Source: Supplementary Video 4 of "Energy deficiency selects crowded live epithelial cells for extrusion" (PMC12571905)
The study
The authors film confluent, mature monolayers of MDCKII cells (a dog kidney epithelial line) and ask what happens in individual cells before they are squeezed out of the layer (extrusion). In one set of experiments they change the osmolarity of the medium for about 10 min, then return the cells to isotonic medium.

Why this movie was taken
It is the isotonic comparison for a companion movie of cells after 20% hypertonic medium. It is a single panel of phase-contrast microscopy, with no fluorescent marker shown; brightness reflects optical properties, not a labelled molecule. The clock is given as h:min and runs from 00:00 to 01:18 over 391 frames, about 12 s per frame on average. The caption instead says one image per minute, so the exact interval is unsure. It is also unsure whether the medium was exchanged during filming. There is no scale bar.

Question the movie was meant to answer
How do the cells and their borders behave over time in isotonic medium, and do any cells leave the layer?

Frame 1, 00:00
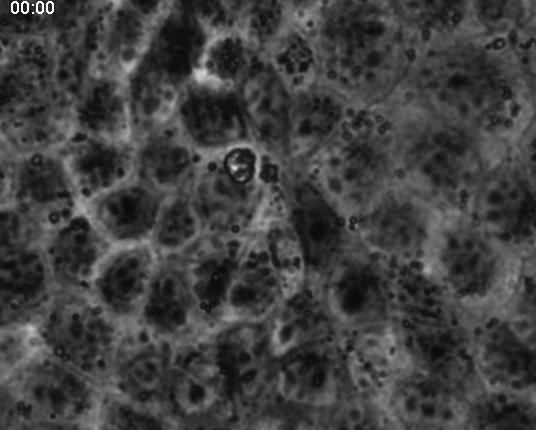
The system is a mature MDCKII epithelium, a single sheet of kidney cells whose tight junctions seal the apical side and whose E-cadherin junctions couple each cell's actomyosin to its neighbours'. In other work, crowding in such sheets activates the stretch-sensitive channel Piezo1 and sphingosine-1-phosphate signalling, and neighbouring cells then contract around a live cell and squeeze it out without opening the barrier. Cell volume matters too, because water follows ions and osmolarity across the membrane. This isotonic control asks how much borders change, and whether cells leave, without an imposed osmotic shrinkage.

The sheet starts confluent, with no open gap, but it is uneven. Small cells outlined by bright borders pack one side, while cells on the other side look broader, with faint boundaries, so local density probably varies. The bright borders may mark differences in cell height or spaces between cells; phase contrast alone cannot separate these. Many cells hold dark round bodies, probably vacuoles or droplets, alongside nuclei that are hard to identify.

One compact, refractile body, much smaller than the surrounding cells, sits over or between them near the centre. It could be a cell already extruded, an apoptotic remnant or debris; a single frame cannot show which, or that extrusion occurred.

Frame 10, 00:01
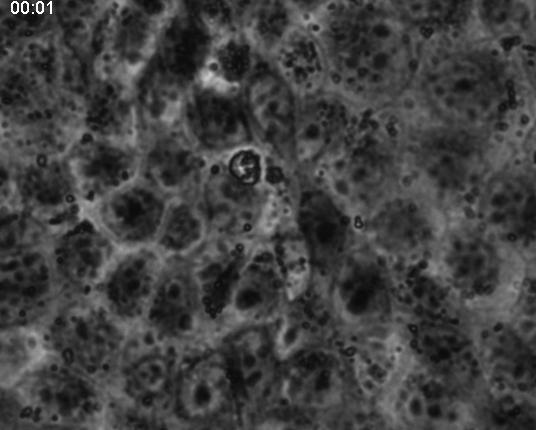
The sheet holds its arrangement over this first minute or so: the tightly packed cells keep the same neighbours, no gap opens, and no cell visibly rounds up or leaves. Most of the displacement is shared by the whole field, so it reads as stage drift rather than migration. The bright rim of one packed cell fades slightly, but focus also seems to shift, so this is not good evidence of a change in cell volume or junctions.

The faster activity is on a smaller scale. Small dark bodies regroup relative to the borders, notably in the broader cells, while the cell outlines barely change. Those inside cells are probably vesicles or droplets moved by motors along microtubules or jostled by the cytoplasm; some may instead lie on the apical surface.

The compact refractile body keeps its size and its place among the same cells, so it is probably attached or resting there rather than floating freely. Its origin remains unresolved.

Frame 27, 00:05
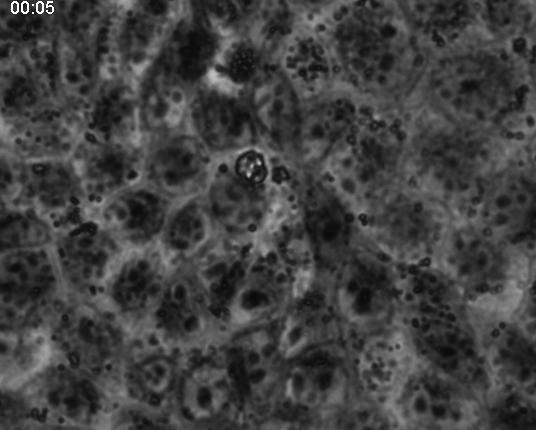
The epithelium keeps its junctional network while individual cells make small adjustments within it. The packed cells still have the same neighbours, and none is seen being squeezed out or leaving a gap. Some of their bright rims soften, while outlines elsewhere sharpen, including that of the cell beside the refractile body. With no uniform narrowing or widening of the borders, this doesn't suggest a sheet-wide volume change; local changes in cell height or small focus shifts could explain it.

The contents of one packed cell rearrange more than its outline: its dark material becomes less central, and a pale rounded area grows clearer at one side. This could be a vacuole or the nucleus coming into view, so swelling can't be inferred.

The refractile body stays beside the same cells at a similar size, but its internal bright spots rearrange. It may be turning or changing inside, which still doesn't establish whether it is alive.

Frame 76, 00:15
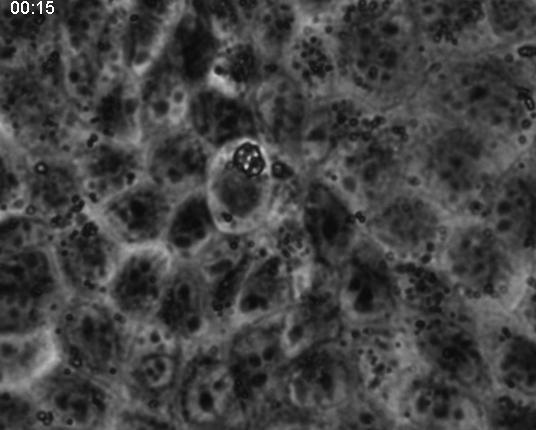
One cell now rounds up out of the sheet's general texture: the one beneath the refractile body. Its boundary was faint until about 00:11, but by 00:15 a smooth, bright rim surrounds it. Its mottled interior has become an even dark centre with a paler margin. Because this is fast and local, focus drift alone is a poor explanation. The cell is probably doming apically as cortical actomyosin tension rises and it loosens from its neighbours, which would fit early extrusion. Mitotic rounding would look similar at this stage, and local swelling is also possible. The cell has not left, and no gap has opened.

The rim now encloses the refractile body too, so that body probably sits on this cell or at its edge.

The small packed cell next to it lost its own bright rim early and has become darker and more angular, while a nearby border brightened from about 00:10. Neighbours may be changing height or being pressed, but active contraction can't be seen here.

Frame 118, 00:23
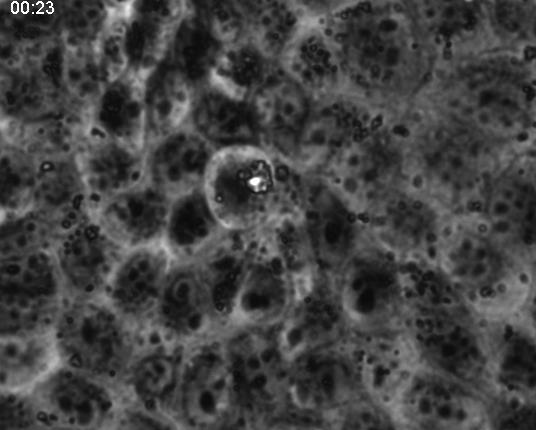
The domed cell keeps rounding without leaving the sheet. Its long oval outline shortens and widens gradually into a near circle of about the same area, as if cortical tension were evening out its shape. Its pale margin becomes fuller on the side facing the packed cells, while the opposite edge stays ill defined, so it may be lifting or loosening unevenly. There is no clear sign that neighbours are closing beneath it. I can't make out a metaphase plate in its dark centre, but phase contrast at this focus could miss one, so mitotic rounding remains possible alongside early extrusion.

The refractile body slides inward from the cell's edge, mostly after 00:19, loses its round outline, and its bright spots merge. It is probably carried or tipped by the changing surface, perhaps with a shift in focus; breakdown is also possible.

A second site becomes active late, among the packed cells at the edge of the field. From about 00:21 the borders there nearly double their brightness above the background, and the cells on either side darken. This is local, so focus drift is a poor explanation; the cells may be shrinking away from one another or changing height at their contacts. The junctional network persists elsewhere, with no gap and no second cell rounding clearly.

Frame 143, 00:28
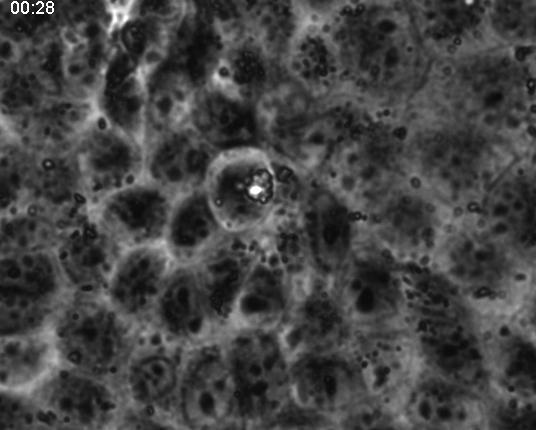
The rounded cell pauses rather than moving on to detachment. It keeps nearly the same size and near-circular outline for these five minutes, so the earlier shape change has largely levelled off, as if cortical tension and attachment were roughly in balance. Its pale margin stays broad on the far side from the dark angular neighbour, small dark granules become visible along its base-facing or lower rim, and the edge beside the refractile body grows a little clearer. Neither a closing ring of neighbours nor a division plane appears, so stalled extrusion and mitotic rounding both remain open. The refractile body stays put, its bright core still ringed by small beads.

The packed cells at the field edge change more. Their shared borders keep lightening, gaining about another 40% in brightness over the background by 00:28, while two cells beside them become dark and sharply outlined. One of these lengthens from about 00:26, and by 00:28 a smooth-edged dark lobe reaches from it toward the other. Cells that shrink or pull up at their contacts could lighten a border this way. In the companion hypertonic movie, a cell that later rounds up is dark and ringed by bright borders on every side; here the lightening lies along only part of each cell. The lobe could be a large bleb or a cell being squeezed. No cell leaves and no gap opens.

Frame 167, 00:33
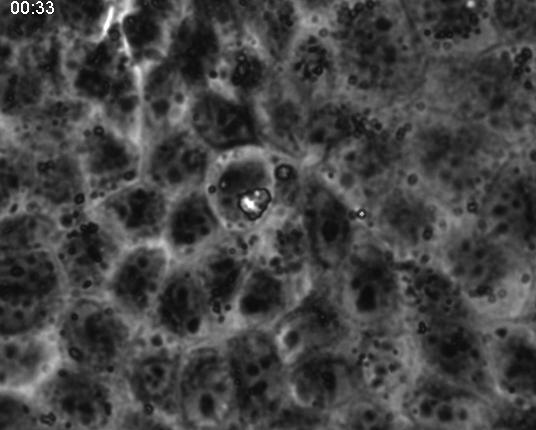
The rounded cell still neither detaches nor divides, but material on or in it is moving. Its outline stays near-circular and about the same size, while the refractile body shifts steadily from its edge toward its granular neighbours, mostly from about 00:30, and a small dark granule moves the opposite way out to the far rim. Because the outline barely changes, overall reshaping of the cell no longer explains the body's movement well. Cortical flow or slow turning of the surface could carry both, but a bright speck between them does not follow one rigid rotation, so they may lie at different depths or move independently. There is still no mitotic plate or closing ring of neighbours to decide between division and extrusion.

At the lightened border in the packed region, the dark cell becomes violently active. Smooth-edged dark lobes push out and withdraw within a minute or two from about 00:28, and by 00:33 the cell's oval outline has broken into irregular dark pieces, some extending past its earlier edge. Lobes that form and vanish this fast look like large blebs, where membrane detaches from a contracting cortex, so the cell is probably dying or under strong contraction, although no death marker is shown. The border beside it straightens into a thin bright line, perhaps because the cell no longer presses on it. No open gap appears and no whole cell is seen leaving.

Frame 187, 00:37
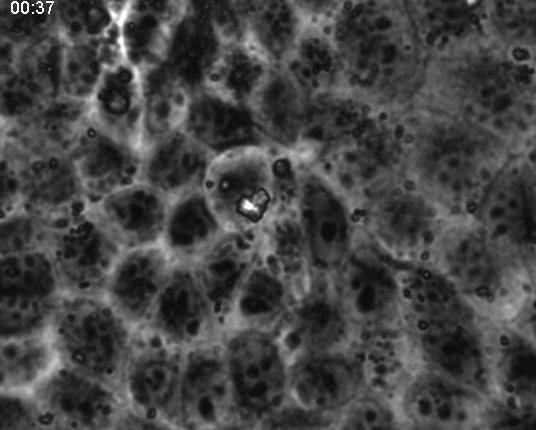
The rounded cell stays in the sheet, neither detaching nor dividing, but its optical profile is changing. Its outline keeps about the same size while the even dark centre shrinks and becomes patchy as the pale margin spreads inward, mostly after 00:35, and its lower edge grows less distinct. The cell may be flattening or relaxing at its apical surface, or moving its contents, though a focus shift could contribute. There is still no mitotic plate, nor neighbours visibly closing beneath it. The refractile body holds its position but becomes more lobed, so it may be turning or breaking up. At the rounded cell's shoulder, the meeting point with the cells beyond it roughly doubles in brightness above the background from about 00:33, so contacts there are also changing.

In the packed region, the broken-up dark cell pulls its contents together. Its scattered pieces regroup into one dark mass by 00:36, and within the last minute a round, ring-like body stands out from that mass, beside smaller lobes and the still brighter border. Because the body forms from material already there, a rounded fragment or large bleb of that cell is likelier than a new vacuole. A similar dark ring-shaped body appears at the field edge. This sequence fits a cell coming apart, probably by apoptosis, although cell death isn't reported by this contrast. No gap opens.

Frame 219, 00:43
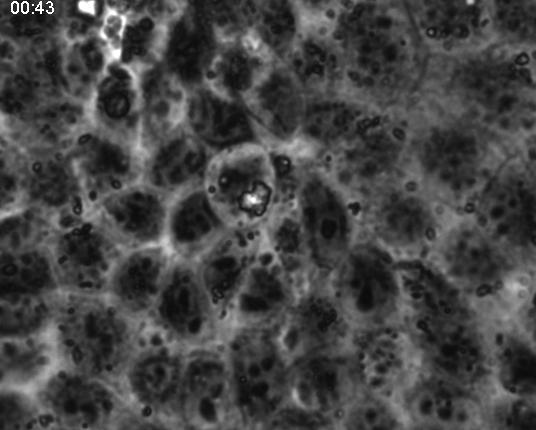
The rounded cell is still held in the sheet, and its contents are changing more than its shape. Its dark centre breaks into smaller patches, with the darkest material beside the bright speck, while the rim becomes traceable again around the refractile body and lower side. That weakens my earlier suggestion of apical flattening; movement of the contents or a focus shift fits better. The refractile body's bright core shrinks within a lobed outline, so it may be turning or degrading. No division plane or closing ring of neighbours appears.

The packed site keeps breaking up. The border there reaches its highest brightness so far near 00:39, and from about 00:40 it stops being a continuous band and opens into a beaded, ring-like outline around small dark round bodies. Blebs or fragments lodged between the cells would look like this, as would fluid-filled spaces. At the field edge beside it, a dim ring-shaped body seen by about 00:41 turns very bright within about a minute. It is only about a quarter to a third of a cell's width, so it is probably a fragment turning refractile as it rounds or lifts rather than a whole extruded cell. The dark ring-like body persists nearby, still lodged where the dark cell was.

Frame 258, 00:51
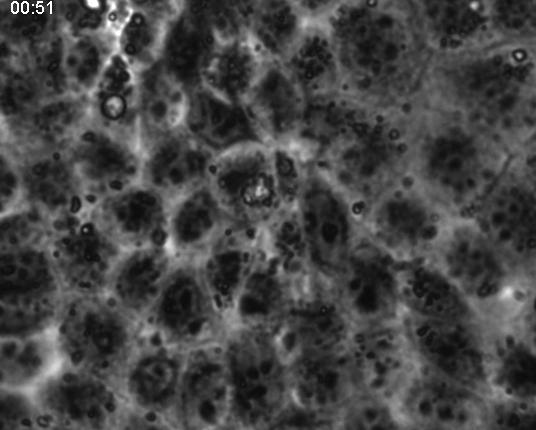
The rounded cell seems to be settling back toward the sheet rather than leaving it. Its circular rim holds until about 00:50, then its lower side blends into the surrounding texture while the opposite arc stays clear. The dark angular neighbour becomes more oval and gains a pale margin, as if it were less compressed. Cortical tension may be relaxing and contact being regained, so I was probably too quick to discount apical flattening. Focus also seems to shift, since small bodies elsewhere gain bright centres, so reintegration isn't secure. With no division plane or daughter cells visible, mitotic rounding looks less likely but isn't excluded.

The refractile body loses its compact bright core and looks more fragmented, consistent with degradation or turning.

At the packed site the dark cell no longer has an outline of its own. What remains is a cluster of small round bodies tapering up to the bright border, with the ring-like body at its base; this gains patchy bright contents from about 00:46, then a smoother bright centre. Such a cluster looks like apoptotic bodies held in the layer, though vesicles in a surviving cell aren't excluded. The ring-like outline at the border itself shrinks and breaks up, as blebs or trapped spaces subsiding would. No gap opens, and no whole cell is seen being extruded.

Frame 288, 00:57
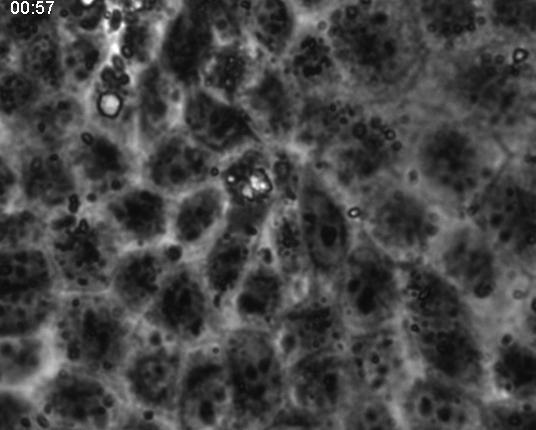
The rounded cell loses its dome over these minutes, and what stays visible is a compact, beaded dark mass around the refractile body. Its pale cap stays broad until about 00:53, then narrows and is nearly gone by 00:57, while the bright core strengthens from about 00:54 and the speck beside it sharpens. The cell could be flattening back into the sheet, leaving this material on top, or condensing and shrinking as it is extruded or dies. My earlier reading of settling back now looks too one-sided, and the core's return argues against its simple degradation.

A smooth grey area spreads just below the mass from about 00:53, perhaps the cell's own flattened cytoplasm or a neighbour moving into the space. The packed neighbour beside it gains a clear bright rim and bulges toward it, so pressure or tension at their contact has probably changed. A small dark body wanders across that neighbour's opposite end through these minutes, changing outline as it goes; it is probably a loose fragment on the apical surface, and the neighbour's own outline there stays much the same.

The ring-like body keeps its place and becomes more uniformly bright inside. No gap opens, and no cell clearly detaches.

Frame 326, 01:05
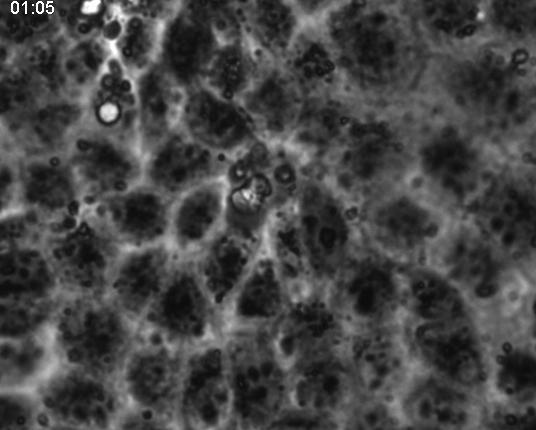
The mass left over the formerly domed cell is now loosening into smooth, rounded lobes, which look like membrane blebs or swelling vesicles. Its bright core first gathers on the side facing the grey area, by about 01:01, while a dimmer lobe separates opposite. Most of the unpacking comes after 01:03, when the core dims and spreads into translucent lobes. A dying cell or fragment whose membrane is detaching from its cortex and taking up water could do this, so continued condensation now looks less likely. Focus may contribute, and live blebbing isn't excluded.

The grey area persists beneath, so something still covers the site. The bright-rimmed neighbour grows broader and tapers to a point toward the mass, and a cell farther along sharpens into a triangle with its apex that way. Both fit neighbours being drawn toward the site, but I see no closing ring, and the mass remains attached rather than leaving. The ring-like body by the packed border becomes rounder, probably as its membrane or surface relaxes.

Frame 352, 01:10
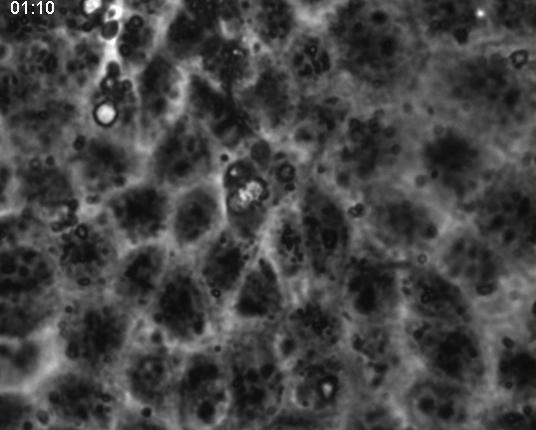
The lobed mass partly regathers instead of continuing to loosen. One lobe gains a bright speck by about 01:06, then the translucent lobes draw in and the core brightens again. By 01:10 the core, this lobe and the grey area share one smooth oval outline, while a separate lobe above becomes darker and rounder. Irreversible swelling and lysis, which I favoured at 01:05, now looks less likely. Blebs can be retracted as actomyosin reassembles beneath them, but turning or a focus shift could also explain this. The oval may be one shrunken cell still held in the layer, or remnants resting on a cell.

The neighbour's broad bright rim narrows and its dark interior rounds off, but its border facing the mass stays bright and sharpens into a single line. Contact with the mass therefore seems to be tightening or steepening on that side, while the lost taper weakens the idea that neighbours are being drawn in beneath it. The triangular cell keeps its apex.

Farther into the packed side, one oval cell narrows into a diagonal band as the cell beside it lengthens, mostly after 01:07. They are probably exchanging space within intact junctions. Beside them, a border that was a pale patch starts to brighten into a line from about 01:09, so tension or height is probably changing at that contact. No gap opens and no whole cell leaves.

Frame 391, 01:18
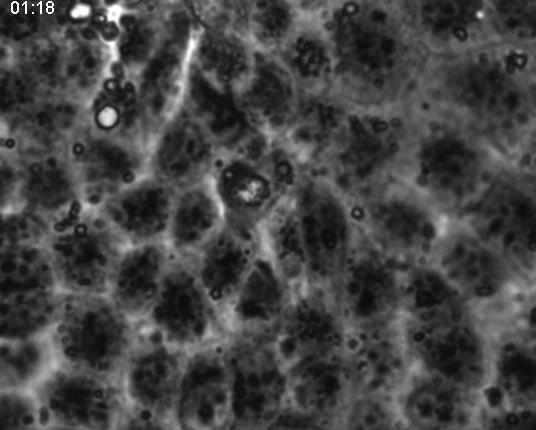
The epithelium ends the movie still confluent, with two disturbed sites unresolved. The lobed mass stays compact: from about 01:12 its dark outline broadens and rounds around the bright speck and mottled core, while the smooth grey area is left outside it, below. The single oval I described at 01:10 now looks more like overlap, so the mass is probably a shrunken cell or remnant lodged on or between cells that still cover the site. The separate dark lobe above it fades, perhaps by retracting or leaving focus. The adjoining border stays bright, but the triangular cell's apex blunts, giving little support for neighbours pulling inward.

The clearer remodelling is among the packed cells, where the kinked border that began brightening near 01:09 straightens, lengthens and gains nearly half as much contrast again. Junctional tension, steeper cell sides or cells shrinking apart could do this; no dark cell is ringed by it.

Over these 78 minutes in isotonic medium, borders change locally without sheet-wide change. One cell rounds and collapses; another, at the lightened field-edge border, blebs and comes apart into a cluster of round bodies that is still lodged there. No completed extrusion of a whole cell is visible, and although death is probable at the second site, phase contrast can't confirm it at either.

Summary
An MDCKII sheet stays sealed because tight junctions close its apical side and E-cadherin couples neighbouring actomyosin cortices, so each cell's shape reflects its own volume and tension and its neighbours' pull. In isotonic medium, this sheet stays confluent from 00:00 to 01:18. A few borders lighten strongly, but never the whole sheet together.

Two cells behave differently. Between about 00:11 and 00:15 one gains a smooth rim and rounds beneath or around a compact refractile body present from the start. It becomes nearly circular by 00:23 and holds that outline until about 00:50, while the refractile body moves across or within it. Rising cortical tension or swelling could produce this dome. By 00:57 the dome is gone, leaving a compact beaded mass that loosens into lobes by 01:05, partly regathers by 01:10 and is still lodged in place at 01:18.

The second is a packed cell near the field edge. Its borders lighten from about 00:21, it pushes out and withdraws dark lobes from 00:28, and by 00:51 only a cluster of round bodies remains, as if it were dying by blebbing. Another packed border brightens and straightens from about 01:09.

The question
The movie answers partly. It answers fairly clearly for borders: comparing 00:00, 00:37 and 01:18, the junctional network persists with local changes, no open gap and no shared change suggesting sheet-wide shrinkage or swelling. Strong border lightening does occur in isotonic medium, but along part of a cell's edge.

It is less clear for cells leaving. I saw no completed extrusion of a whole cell and no closing ring of neighbours. In the companion hypertonic movie, a dark angular cell becomes ringed on all sides by bright border, then turns pale and finally refractile; no cell here follows that course. One cell does round (00:15), stay domed (00:37) and collapse to a compact mass (00:57), and another comes apart (00:28 to 00:51). These could be flattening back, death or unfinished extrusion, and phase contrast alone cannot decide. One small field for each condition cannot give an extrusion rate or show an osmotic effect.

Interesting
1. The domed cell may be handling the refractile body, which lies inside its rim at 00:15 and farther inward at 00:37. Other epithelial cells can engulf apoptotic cells (PMC5712531), but the body could simply ride on the surface. Confidence is low. Confocal z-stacks with membrane, annexin V and lysosomal markers would test this.

2. The dome holds for about 35 minutes, then collapses without visible division or detachment. This could be a stalled extrusion, a transient volume change or a dying cell. I am confident of the shape change, but not its cause. Volume imaging with myosin, E-cadherin, chromatin and caspase reporters would separate these; blocking myosin would test whether tension sustains the dome.

3. Borders lighten at two packed sites with different outcomes: beside a cell that blebs and breaks up (from 00:21), and at a border that straightens while its cells stay intact (from 01:09). Local shrinkage, rising tension or steeper lateral walls could explain the lightening. I am confident it happens and is not focus drift, moderately confident that the first cell dies, and unsure what links the two. A caspase reporter with volume imaging would test death and shrinkage, laser ablation would measure tension, and z-stacks would show wall angle.

